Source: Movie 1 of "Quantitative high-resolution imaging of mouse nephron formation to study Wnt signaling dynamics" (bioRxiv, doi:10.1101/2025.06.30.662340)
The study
The authors culture dissected embryonic mouse kidneys (E12.5 or E13.5) on fibronectin-coated glass in a small volume of medium, film them live by confocal microscopy, and use endogenously tagged proteins to follow Wnt signalling while nephrons form.

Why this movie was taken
It is part of the first description of the Cherry-Lef1 knock-in mouse, in which mCherry is inserted at the start codon of the endogenous Lef1 gene. Lef1 is a transcription factor of the Wnt/β-catenin pathway. No treatment is mentioned. Three panels show the same kidney: left, Cherry-Lef1 (displayed in green, although the tag is a red fluorescent protein); middle, bright field (BF); right, the two merged. The methods give one image every 10 min; the printed clock appears to be hours:minutes, from 00:00 to 12:10. Scale bar 100 µm. The field matches the low-zoom setting (about 708 µm wide), probably shown as a projection of several planes. The exact embryonic age and whether one or both gene copies are tagged are not stated for this movie.

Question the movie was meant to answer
Where in the growing kidney does Cherry-Lef1 signal appear, and how do its distribution and intensity change over time?

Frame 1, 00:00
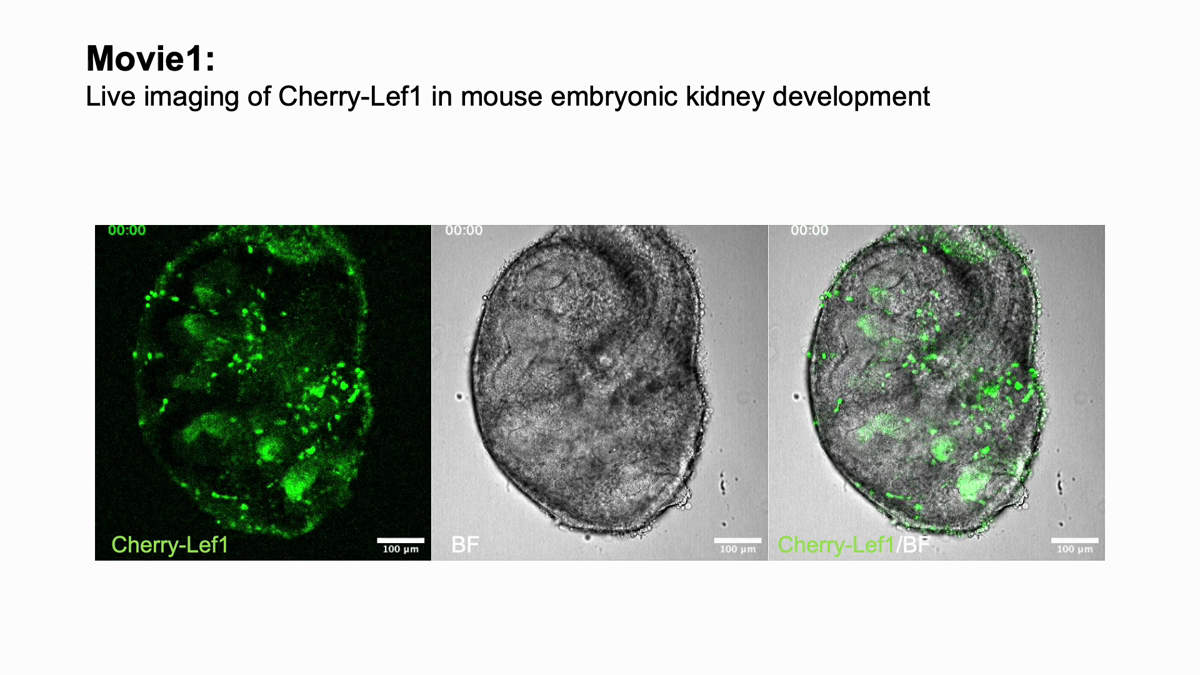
This is a cultured embryonic mouse kidney, in which an epithelial ureteric bud branches through mesenchyme containing nephron progenitors. From other work, Wnt9b from the bud prompts progenitors beside its tips to gather into pretubular aggregates. These switch on Wnt4 and become epithelial renal vesicles, the first nephron structures. Stabilised β-catenin has no DNA-binding domain of its own and acts through TCF/Lef factors. Lef1 is both such a partner and a Wnt target, and it marks committed aggregates (PMC7228766). Because mCherry is fused to the endogenous protein, the signal reports Lef1 abundance, not β-catenin activity directly. The movie asks where and when Lef1 accumulates as the kidney grows.

Nephron formation has already begun, unevenly. Cherry-Lef1 is concentrated in discrete patches, with two compact clusters, roughly 40 and 55 µm across, brightest near one pole and fainter, broader patches inside the convex margin. Bright field does not resolve bud tips here, but β-catenin-Venus recorded in this same kidney (the paper's Movies 2 and 3) does: the faint patches lie against bud tips, and each bright cluster surrounds a small β-catenin-lined cavity, so both clusters are probably renal vesicles already. The scattered, intense, cell-sized spots in the interior and along the edge are less certain. They show no matching β-catenin-Venus signal, and macrophages and blood cells are known to occupy the clefts between progenitor groups at E12.5 (PMC6374076), so they are more likely such cells, or dying cells, than Lef1-expressing progenitors.

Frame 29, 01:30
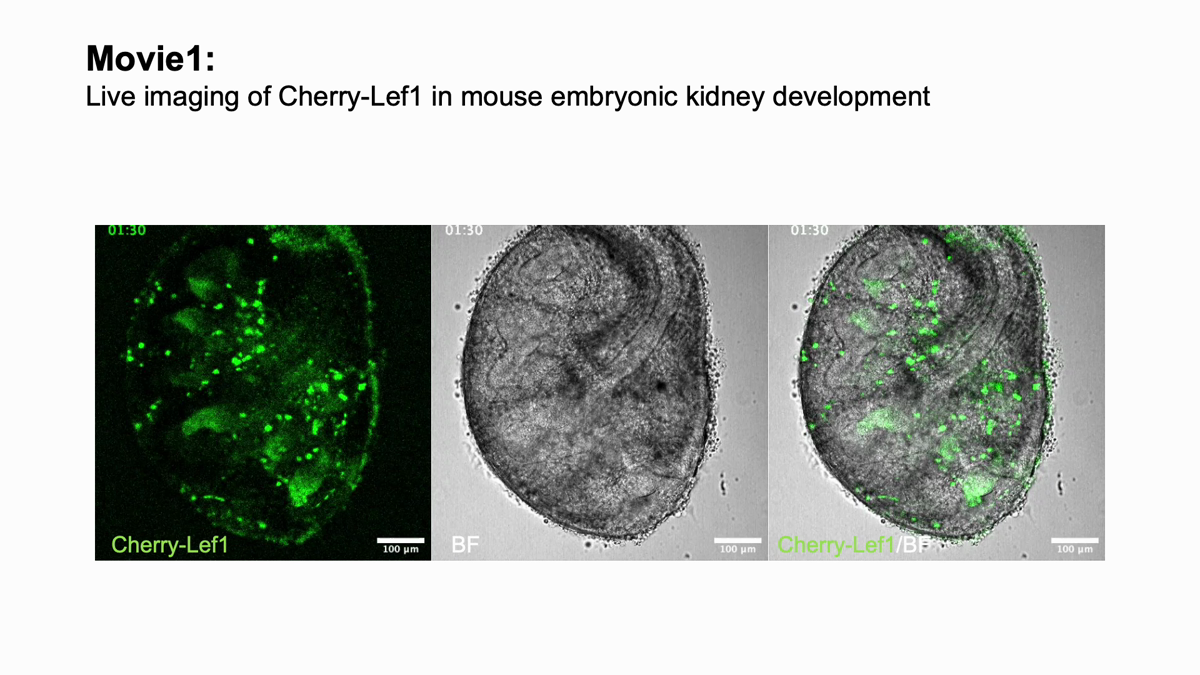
The kidney is settling and spreading on its fibronectin-coated glass, while the Lef1 pattern it started with largely persists. The organ widens by several percent, the indentation in its flank smooths out, and a curved, parallel-walled tube becomes clearer in bright field; β-catenin-Venus in the same kidney shows it to be the epithelial ureter or ureteric bud trunk. That tube has little Cherry-Lef1, so the strong patches are not simply a feature of all Wnt-exposed epithelium.

The patches inside the convex margin keep their positions, and the lower one now reads as a curved band, which fits a stable group of induced cells. Of the two bright clusters, the one nearest the pole persists with a modest loss of brightness, but its rounder neighbour dims by about a third and becomes diffuse. The β-catenin lining of that neighbour's cavity fades alongside its Lef1, and a bud branch comes into view next to it. Two unrelated proteins fading together suggests that the vesicle is moving out of the imaged depth as the tissue flattens, rather than losing Lef1.

The intense single spots change position relative to one another while the patches stay put. This strengthens the suspicion that many are mobile or displaced cells, such as blood cells or macrophages, rather than committed progenitors. Rounded cells also accumulate outside the margin, probably shed from the explant's surface.

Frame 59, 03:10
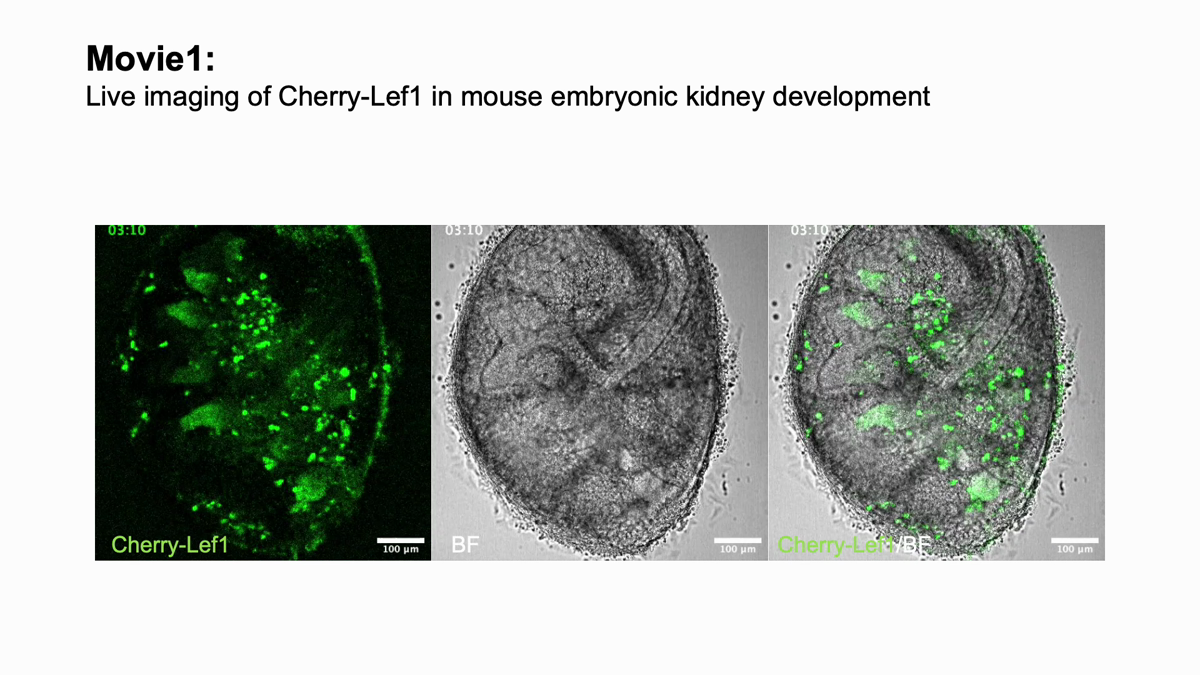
Cells in the patches inside the convex margin are probably accumulating Lef1, as expected if Wnt/β-catenin signalling continues in newly committed progenitors. The two upper patches gradually become brighter and better defined, and a weaker one between them and the curved band becomes easier to see. All keep their positions, which favours rising Lef1 in resident cells over migration. The cluster near the pole dims slightly and its rounder neighbour keeps fading, so a general gain in signal is unlikely, although flattening could still bring individual patches into or out of focus.

The weak patch overlaps a bulbous contour that sharpens in bright field. β-catenin-Venus in the same kidney outlines this contour as one arm of a forked ureteric bud tip, with the weak patch lying just inside it, as expected of induced mesenchyme beside the bud. In the curved band, a β-catenin line already runs from the neighbouring bud tip along the Lef1-positive cells, so that group is probably becoming epithelial earlier than the weak patch.

Intense interior spots rearrange into a rounded group about 100 µm across, consistent with mobile cells or cells displaced as tissue flattens. The explant keeps widening slightly, and thin, flattened cells now extend beyond its margin, probably crawling on fibronectin.

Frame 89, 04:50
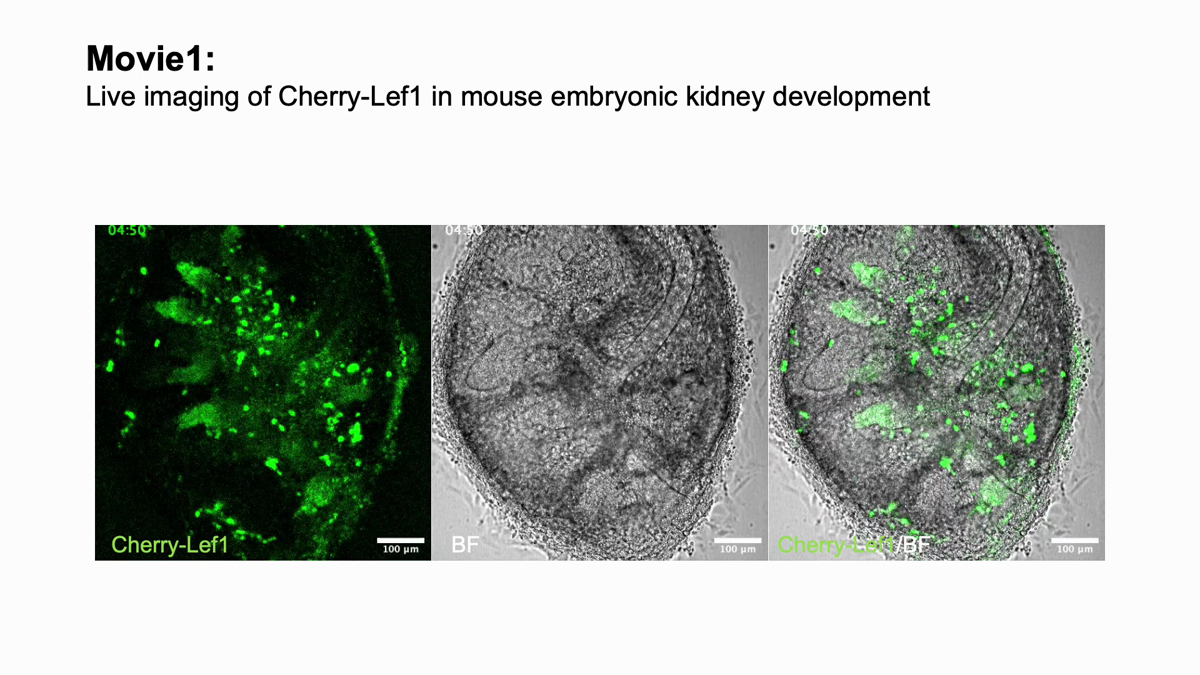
Lef1 probably keeps accumulating in fixed groups of committed cells, at different rates from site to site. The two upper patches inside the convex margin brighten gradually and sharpen into wedges, and the weak patch below them becomes distinct, while the curved band and the cluster near the pole change little. This unevenness fits nephrons starting at different times. A faint, diffuse patch also becomes visible among the spots near the opposite flank; β-catenin-Venus shows a short line within it, so it is probably a nephron rudiment that has begun to form epithelium. Diffuse interior signal rises too, so thinning tissue that brings cells into focus may explain part of the gain.

The bud-tip contour is now a sharper, elongated outline. The weak patch lies mostly toward its inner end, leaving much of the outlined area dim. That fits induced mesenchyme beside the bud, with little Lef1 in the tip epithelium itself.

The rounded group of intense spots loosens, as expected of mobile or passively displaced cells. The explant widens slightly further, and its loose outer fringe thickens as peripheral cells spread or shed.

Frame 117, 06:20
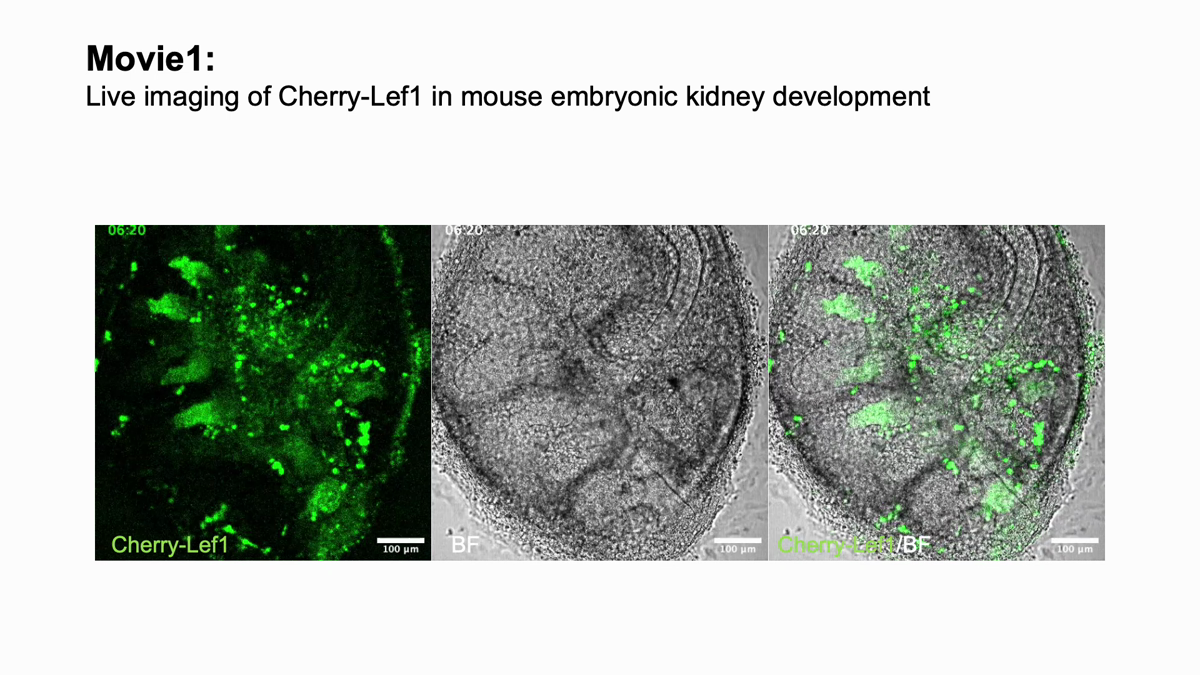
Lef1 domains become visible at more sites while the established ones brighten and sharpen, as expected if induction is asynchronous. The weak patch beside the bud tip brightens into a wedge, joining the two upper patches and the former curved band in a row along the inside of the convex margin. The diffuse patch near the opposite flank persists and becomes clearer around a stronger β-catenin line in the same kidney's Venus recording, which supports its reading as an epithelialising nephron rudiment. Broader, weaker Lef1 signal also emerges gradually beside the tube and nearer the pole. These areas could be newly induced cells, Lef1-positive stroma, or deeper tissue brought into focus by flattening.

The upper patches shift slightly outward, probably carried by tissue spreading or bud growth. The bud-tip outline loses its crisp inner edge in bright field as broad lobes separated by dark clefts become plainer, but β-catenin-Venus still shows the forked tip there. A β-catenin line now runs from that tip along the newest wedge. The wedge's narrow end points toward the tip, as expected if the distal end of the nephron is the end that will join the bud.

Many intense spots scatter, and some line up in rows around the flank patch. They may be mobile cells confined to vessels or tissue boundaries, or displaced by compacting tissue.

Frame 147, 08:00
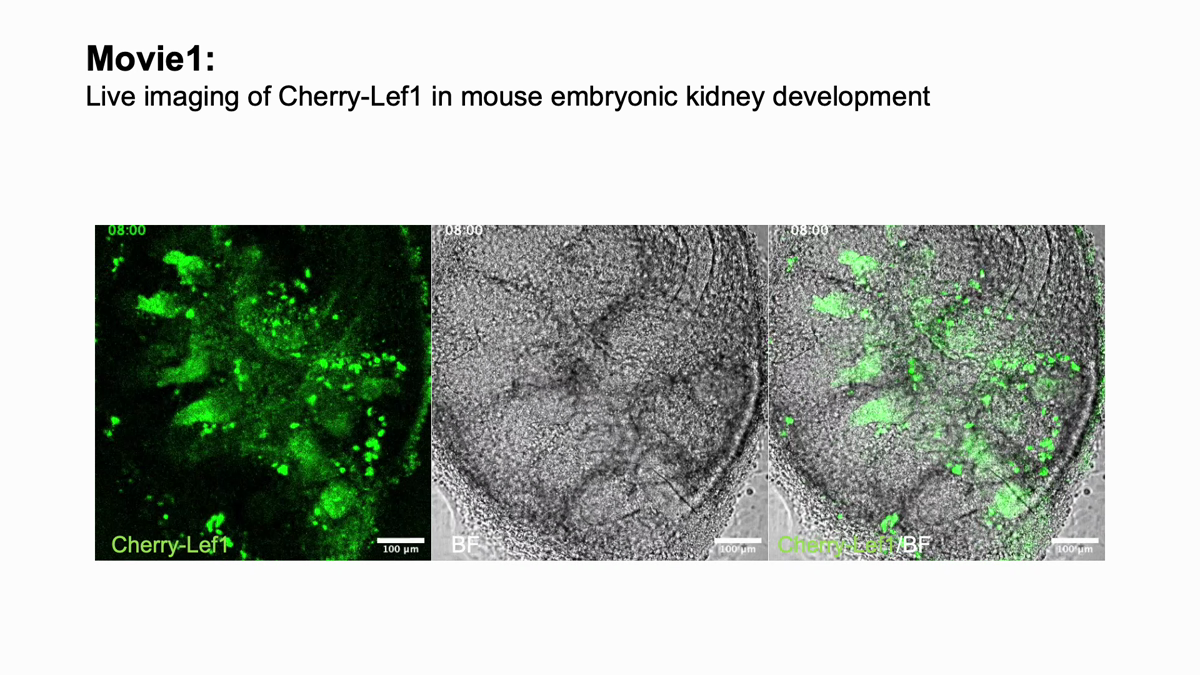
Lef1-positive domains continue to strengthen and compact, probably as committed cells accumulate the protein at staggered times. The late-starting wedge inside the convex margin brightens by about a third and approaches its neighbours. Nearer the pole, a formerly diffuse patch becomes distinct beside a bud branch. It lies where the rounder of the two original clusters faded, and small β-catenin foci sharpen there too, so it is probably partly that vesicle returning to view rather than only a new induction. A new faint patch also appears between it and the flank patch. A broad, weaker domain emerges beneath the central spots, although thinning tissue may contribute to this interior gain.

The four wedges now read as two pairs, each facing across a dark cleft between lobes. β-catenin-Venus shows that the lobes are neighbouring bud trees: each wedge clings to the cleft-facing side of its own tip, where aggregates are known to form. In three of the wedges a β-catenin line runs lengthwise and meets the tip, so these groups are already partly epithelial. The upper wedges keep drifting outward as the explant widens, which suggests growth or spreading carries them.

Near the flank, intense spots gather into almost continuous rows, then begin to separate into individual cells by 08:00. Such rapid regrouping fits mobile or passively displaced cells, unlike the stable Lef1 domains.

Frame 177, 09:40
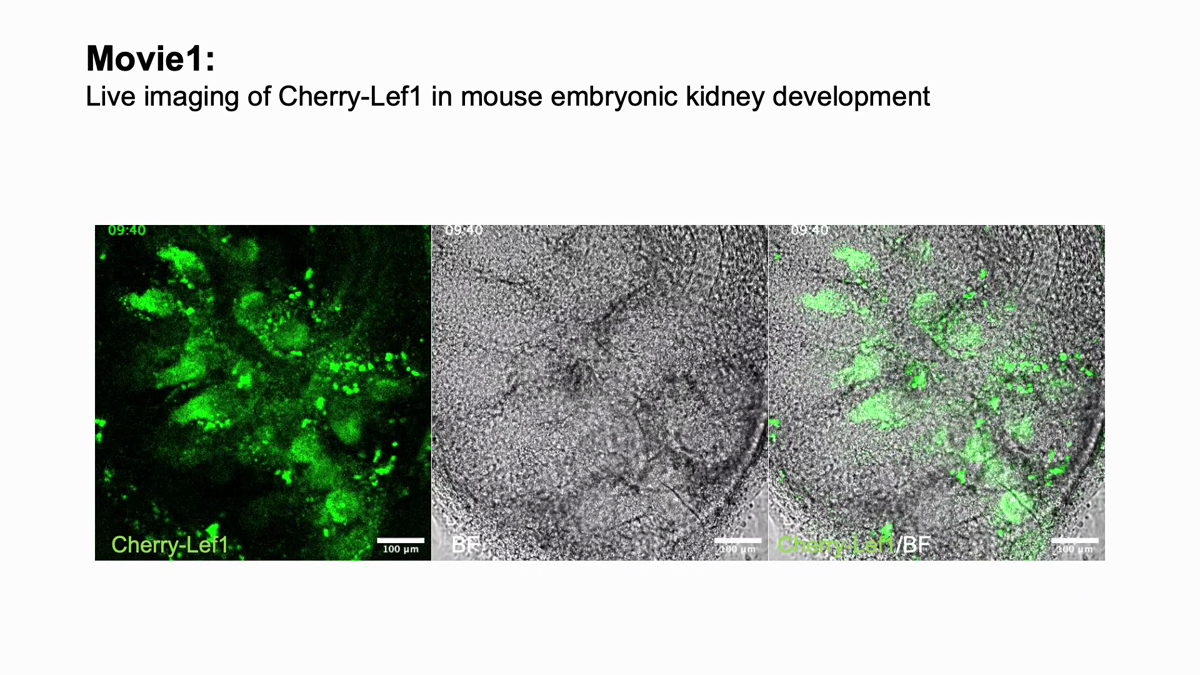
Lef1 is now resolving into distinct domains in the interior, probably as later groups of induced cells accumulate the protein and compact. The broad central domain gradually separates into a curved patch and a rounder one, each around a small β-catenin focus in the same kidney's Venus recording, as expected of renal vesicles forming an apical surface. The faint patch deep to the flank condenses into a compact wedge, while the older patch nearest the flank persists with little change. Those leading to the pole sharpen. The four older wedges change much less, so the newer sites appear to be catching up. However, the upper two have reached the top of the display range, which hides further gain, and continued flattening could also improve the focus of newer sites.

A Lef1-poor strip becomes clearer between the central pair and the outer wedges. It is filled by a β-catenin-positive ureteric bud branch joining the tube, so induced cells lie on both sides of an epithelium that itself stays low in Lef1. Bright field does not trace its walls. The cluster near the pole stays compact and rounded around a bright β-catenin focus, which fits a renal vesicle.

The intense spots thin out along the lower flank and around the central pair, while the row above persists. Movement, clearance or loss of focus could explain this.

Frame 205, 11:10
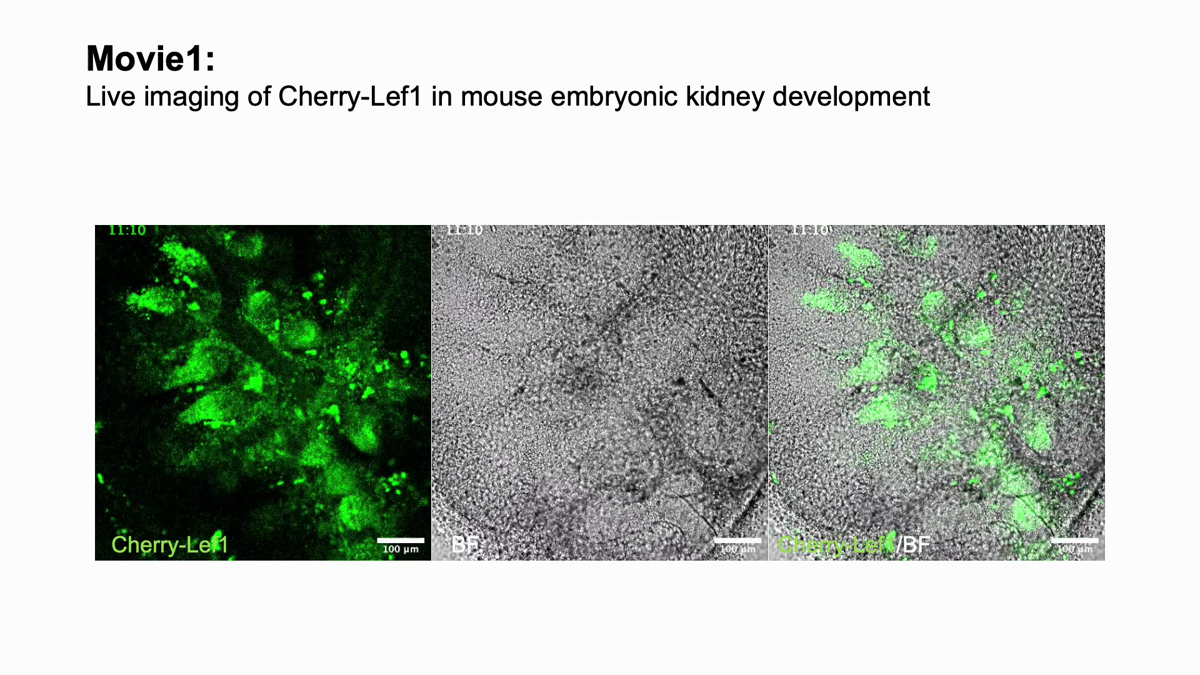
Lef1-positive groups are continuing to mature around a ureteric bud branch. The Lef1-poor strip gradually resolves into a straight, nearly parallel-sided band, roughly 50 µm wide, with the central pair along one side and the outer wedges on the other. β-catenin-Venus in the same kidney now marks it as a continuous branch running from the tube to the bud tips. Cells beside the bud accumulate Lef1 while the bud epithelium stays low.

The two central domains each brighten by about a fifth and become rounder, and the newer wedge deep to the flank brightens further, so these later sites are still maturing. Each contains a β-catenin focus or slit that enlarges over the same period, as expected of an apical surface forming inside a vesicle; Lef1 alone does not show this. The lower two outer wedges change little, while the upper two dim slightly. Because display clipping blunted the upper pair's earlier peak, and the bud tip beside them also blurs, this does not establish a true Lef1 plateau or loss.

The pole cluster and the newer wedge move outward as the nearby margin advances, probably carried by tissue spreading. The rows of intense spots break up and thin out while the domains persist, again separating these cells from the resident Lef1-positive groups.

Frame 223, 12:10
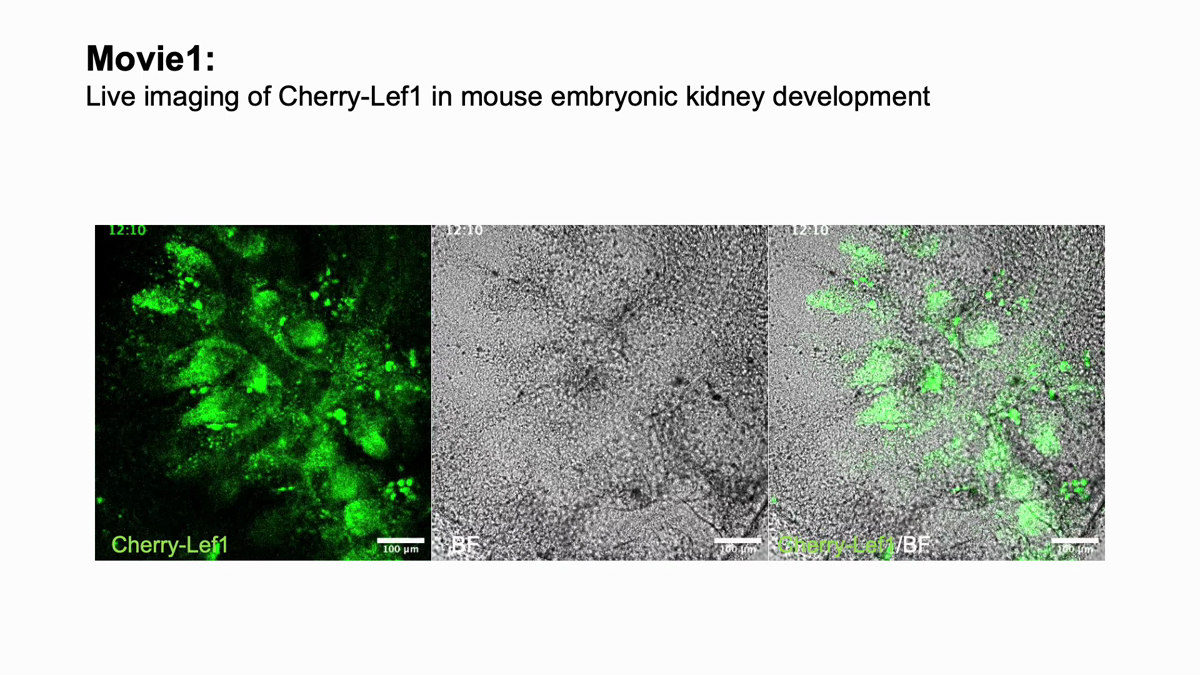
Lef1-positive groups hold their places around the Lef1-poor bud branch, while thin, weaker lines of signal increasingly outline it. A line extends along the edge of the strip from the central pair, and another arcs over an outer wedge, beside a stalk of the branched bud. They become clearer gradually, mostly by 11:40. They lie just outside the β-catenin-positive epithelium, so they may be flattened stromal or mesenchymal cells lining the bud, although autofluorescence or sharper focus remain possible.

The lower member of the central pair fills out into a rounder, slightly brighter domain, while its partner gains little, so neighbouring sites need not mature in step. The pole domains and the lower outer wedges change little, but the two upper outer wedges dim by a further tenth or more. The bud tip beside them blurs in the β-catenin-Venus recording at the same time, so they are probably leaving the imaged depth rather than losing Lef1. Lef1 does not resolve lumens, but β-catenin lines the interior of the central, polar and newer flank-side domains, which supports reading them as renal vesicles or slightly later nephrons.

Intense spots keep regrouping, tightening into a cluster near the pole. Over 12 hours, Lef1 has thus resolved into more, sharper domains around the bud tree at staggered times, probably reflecting asynchronous nephron formation, with flattening contributing to some apparent gains and losses.

